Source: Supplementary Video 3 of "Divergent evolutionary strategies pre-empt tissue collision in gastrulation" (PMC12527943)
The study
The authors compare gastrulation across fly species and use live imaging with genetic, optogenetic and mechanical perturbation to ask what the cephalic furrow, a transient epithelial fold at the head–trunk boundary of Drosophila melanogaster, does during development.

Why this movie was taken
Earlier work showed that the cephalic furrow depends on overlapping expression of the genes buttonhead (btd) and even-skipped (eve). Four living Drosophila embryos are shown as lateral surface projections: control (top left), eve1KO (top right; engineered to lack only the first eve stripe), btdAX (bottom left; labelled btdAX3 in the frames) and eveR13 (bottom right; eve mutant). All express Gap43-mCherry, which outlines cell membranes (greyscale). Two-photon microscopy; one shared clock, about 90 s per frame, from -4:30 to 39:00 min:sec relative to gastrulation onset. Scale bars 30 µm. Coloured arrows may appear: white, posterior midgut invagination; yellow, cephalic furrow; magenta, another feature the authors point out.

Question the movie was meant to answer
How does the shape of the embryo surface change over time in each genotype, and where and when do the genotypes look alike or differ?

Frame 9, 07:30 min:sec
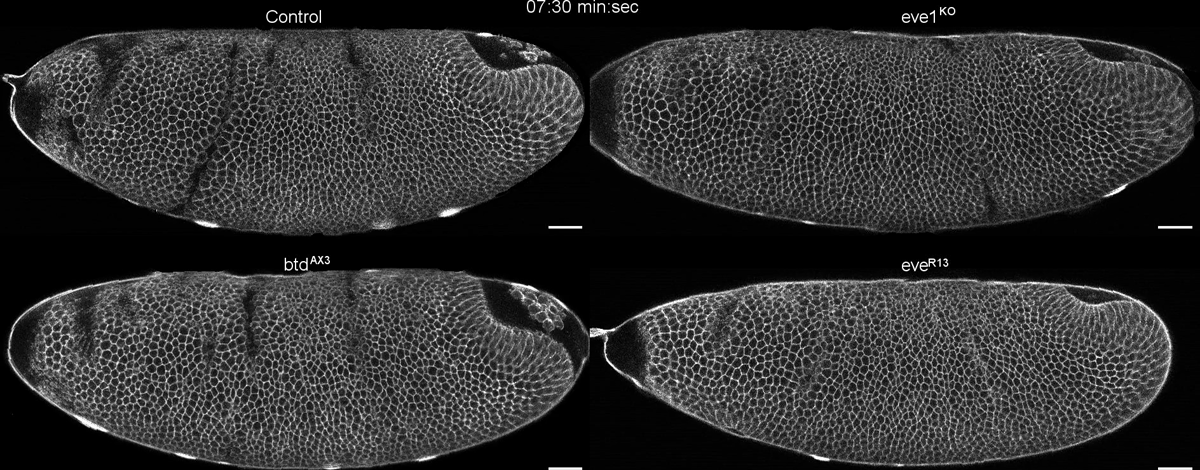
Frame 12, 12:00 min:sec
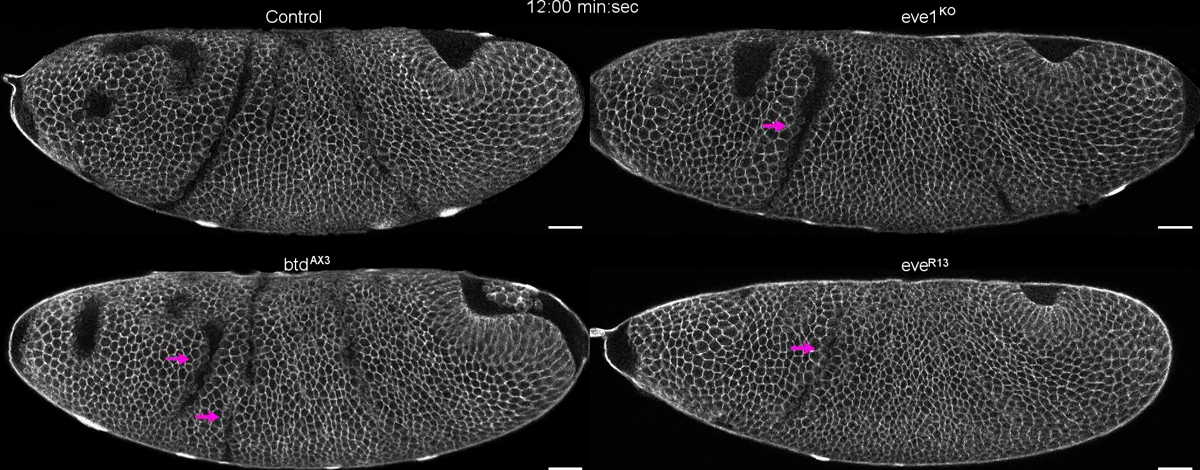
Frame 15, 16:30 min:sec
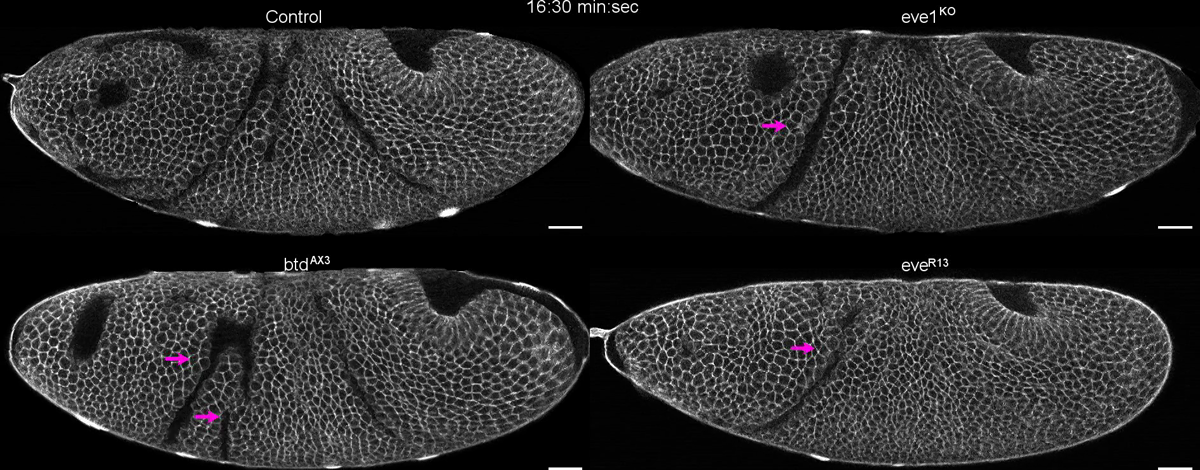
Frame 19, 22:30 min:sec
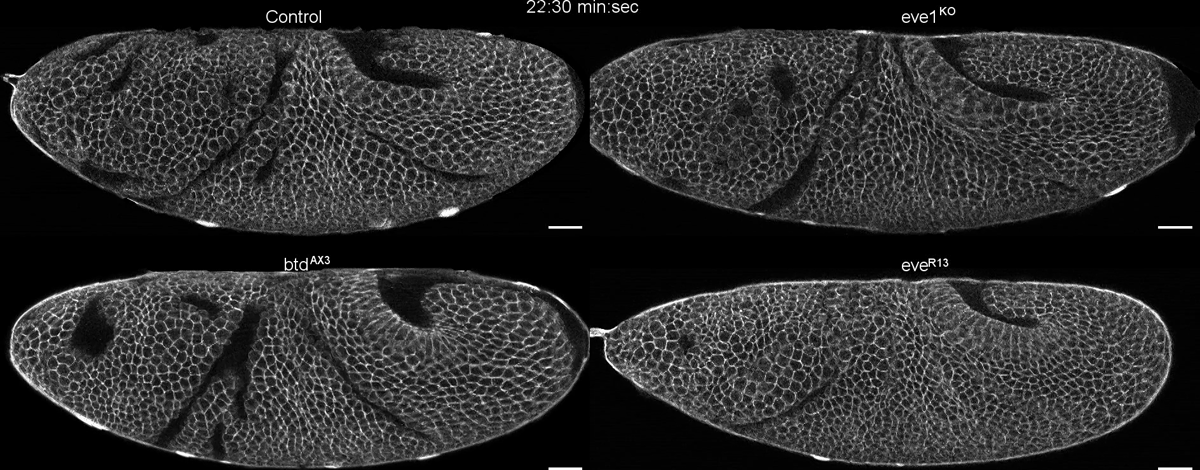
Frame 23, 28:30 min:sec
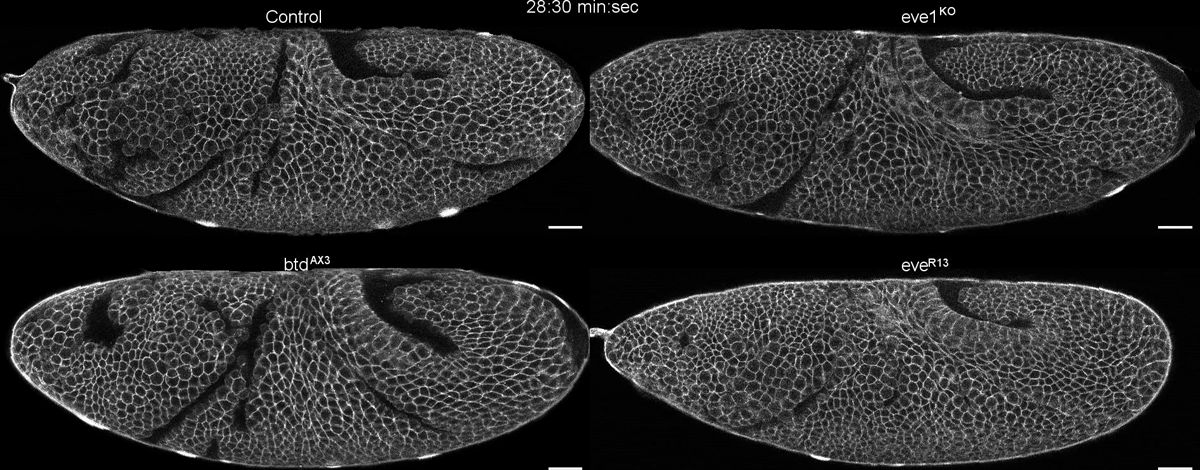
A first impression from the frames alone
The head may sink at two recurring sites, with a different site exaggerated in btdAX and eve1KO. Seen: small dark pits recur at two approximate head positions. The control has a small front pit and dim dorsal depressions farther back. btdAX strongly enlarges and retains the front pit, while its rear site stays small. eve1KO opens a broad, sharp-edged rear pit by 10:30 that is nearly gone by about 24:00, with only a faint front spot. eveR13 has a small front hole from about 15:00 to 28:30. Inference: the head may have two soft or active sites, and the furrow mutation may decide which one takes up excess tissue. The notes asked whether the largest pits are the same structure; two conserved sites would explain why they are not. Alternatives are internalizing mitotic or neurogenic domains, or mis-specified head segments in btdAX. One embryo per genotype.

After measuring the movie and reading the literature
Extra head dents vary between fly embryos
Small patches of the early fly head can sink briefly, even in normal embryos, but the size and place of the largest dent differ between embryos of the same genotype, which fits the variable buckling the authors already report.

Three tests this finding needs could not be run: sections through the pits, registration of many embryos, and pit scoring with mitosis or germband extension blocked. The cause is therefore untested.

What is seen is that the head surface dents at a few places besides the cephalic furrow. In this movie a front pit was measured in 4 of 4 embryos, though it is substantial only in the control (448 µm2) and btdAX (1,017 µm2, lasting to the end); it reaches 59 µm2 in eveR13 and 35 µm2, in one frame, in eve1KO. A rear pit was measured in 3 of 4, largest in eve1KO (894 µm2, nearly gone by 24:00) and absent in eveR13. Front pits lie at 0.30-0.41 of the distance from tip to head-trunk boundary. Rear pits lie at 0.71-0.72 in two embryos but 0.84 in btdAX, so two shared sites are only partly supported. Tissue really leaves the projected layer, but dark area is not depth.

The inference that the mutation chooses the site fails in the one other filmed eve1KO embryo: its large extra fold is anterior, at 0.43. Four eve1KO embryos in Extended Data Fig. 4e range from a large front dent to almost none, one of them probably that same embryo. Another eveR13 embryo has a long head fold rather than a tiny hole. In favour of a front preference in btdAX, a second btdAX embryo has a front buckle too.

Normal embryos can dent. Three of six controls looked at show a front dent; the other three do not, so it is not constant, although viewing angle may hide it. In Video 11 the control patch closes as neighbours enlarge and divide, with no MyoII enrichment, a weak test in recessed tissue.

The authors already describe variable extra head buckles and attribute them to compressive stress. The companion paper finds ectopic folds beside mitotic domains, also in 28 of 36 wild-type embryos. Variable buckling is the simplest reading, about 65% likely. Timing speaks against a purely mitotic trigger: the Video 11 patch exists by about 2:15 and the Video 2 fold by about 6 min, before visible cytokinetic rings. That early onset is the one small point left open.

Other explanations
Genotype decides which site takes excess tissue: contradicted in 1 of 1 other filmed eve1KO embryos and by variation in Extended Data Fig. 4e; btdAX preference for the front is untested as a rule, though a second btdAX embryo in Extended Data Fig. 5d also has a front buckle. About 8%.
Patterned or active early inward movement at the front: for it, early onset (by about 2-6 min) and similar fractions 0.30-0.43; against it, only 3 of 6 controls show a dent and no MyoII rise was seen, a weak test. About 20%.
Out-of-plane division of mitotic domain 9: the paper calls MD9 late, whereas these pits open by about 10 min. About 3%. Later dim patches after about 20 min may be MD9 (inference).
Projection or roll artefact alone: smooth opening with cells displaced argues against it, about 4%; it probably contributes to differences in apparent size.
Mis-specified btd head segments: may enlarge the btdAX front pit, but cannot explain dents in eve1KO or controls; not excluded as a modifier.

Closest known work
PMC12527943 (source, opened): same kind of extra head buckle, reported as variable; does not map two sites or discuss pits in controls.
PMC12527948 (companion, opened): nearest separate paper. Ectopic folds form between or beside mitotic domains, vary between embryos, and occur in 28 of 36 wild-type embryos, 42.9% of those with anterior folds; mean area 0.6x10^3 µm2 against 2.3x10^3 (btd) and 3.2x10^3 (eve). It reports that mitotic expansion always precedes ectopic folding; the early onset seen here differs. It concerns the head-trunk region and I could not view its figures, so whether the front pit was counted is unknown; eve1KO is not used.
PMC9262390 (not opened; abstract only): division orientation in head mitotic domains, no pit mentioned.
Left as new: only the rough recurrence of a front dent at 0.30-0.43 and its early onset, in a few embryos.

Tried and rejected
A first threshold with an eroded mask missed dorsal pits near the rim in early frames and found no eveR13 front hole; it was replaced by fixed regions, whose limits were placed by eye. The Video 2 control gave no early head pit under the measurement that found the eve1KO fold. Videos 4, 5 and 12 were sampled for pits and showed none that I could identify; because even the Video 5 control shows none, the stg and khft embryos there cannot test the cause. Myosin was lower in recessed tissue in Videos 2 and 11, but recession prevents a firm conclusion. Literature searches found no separate report of two head pits.

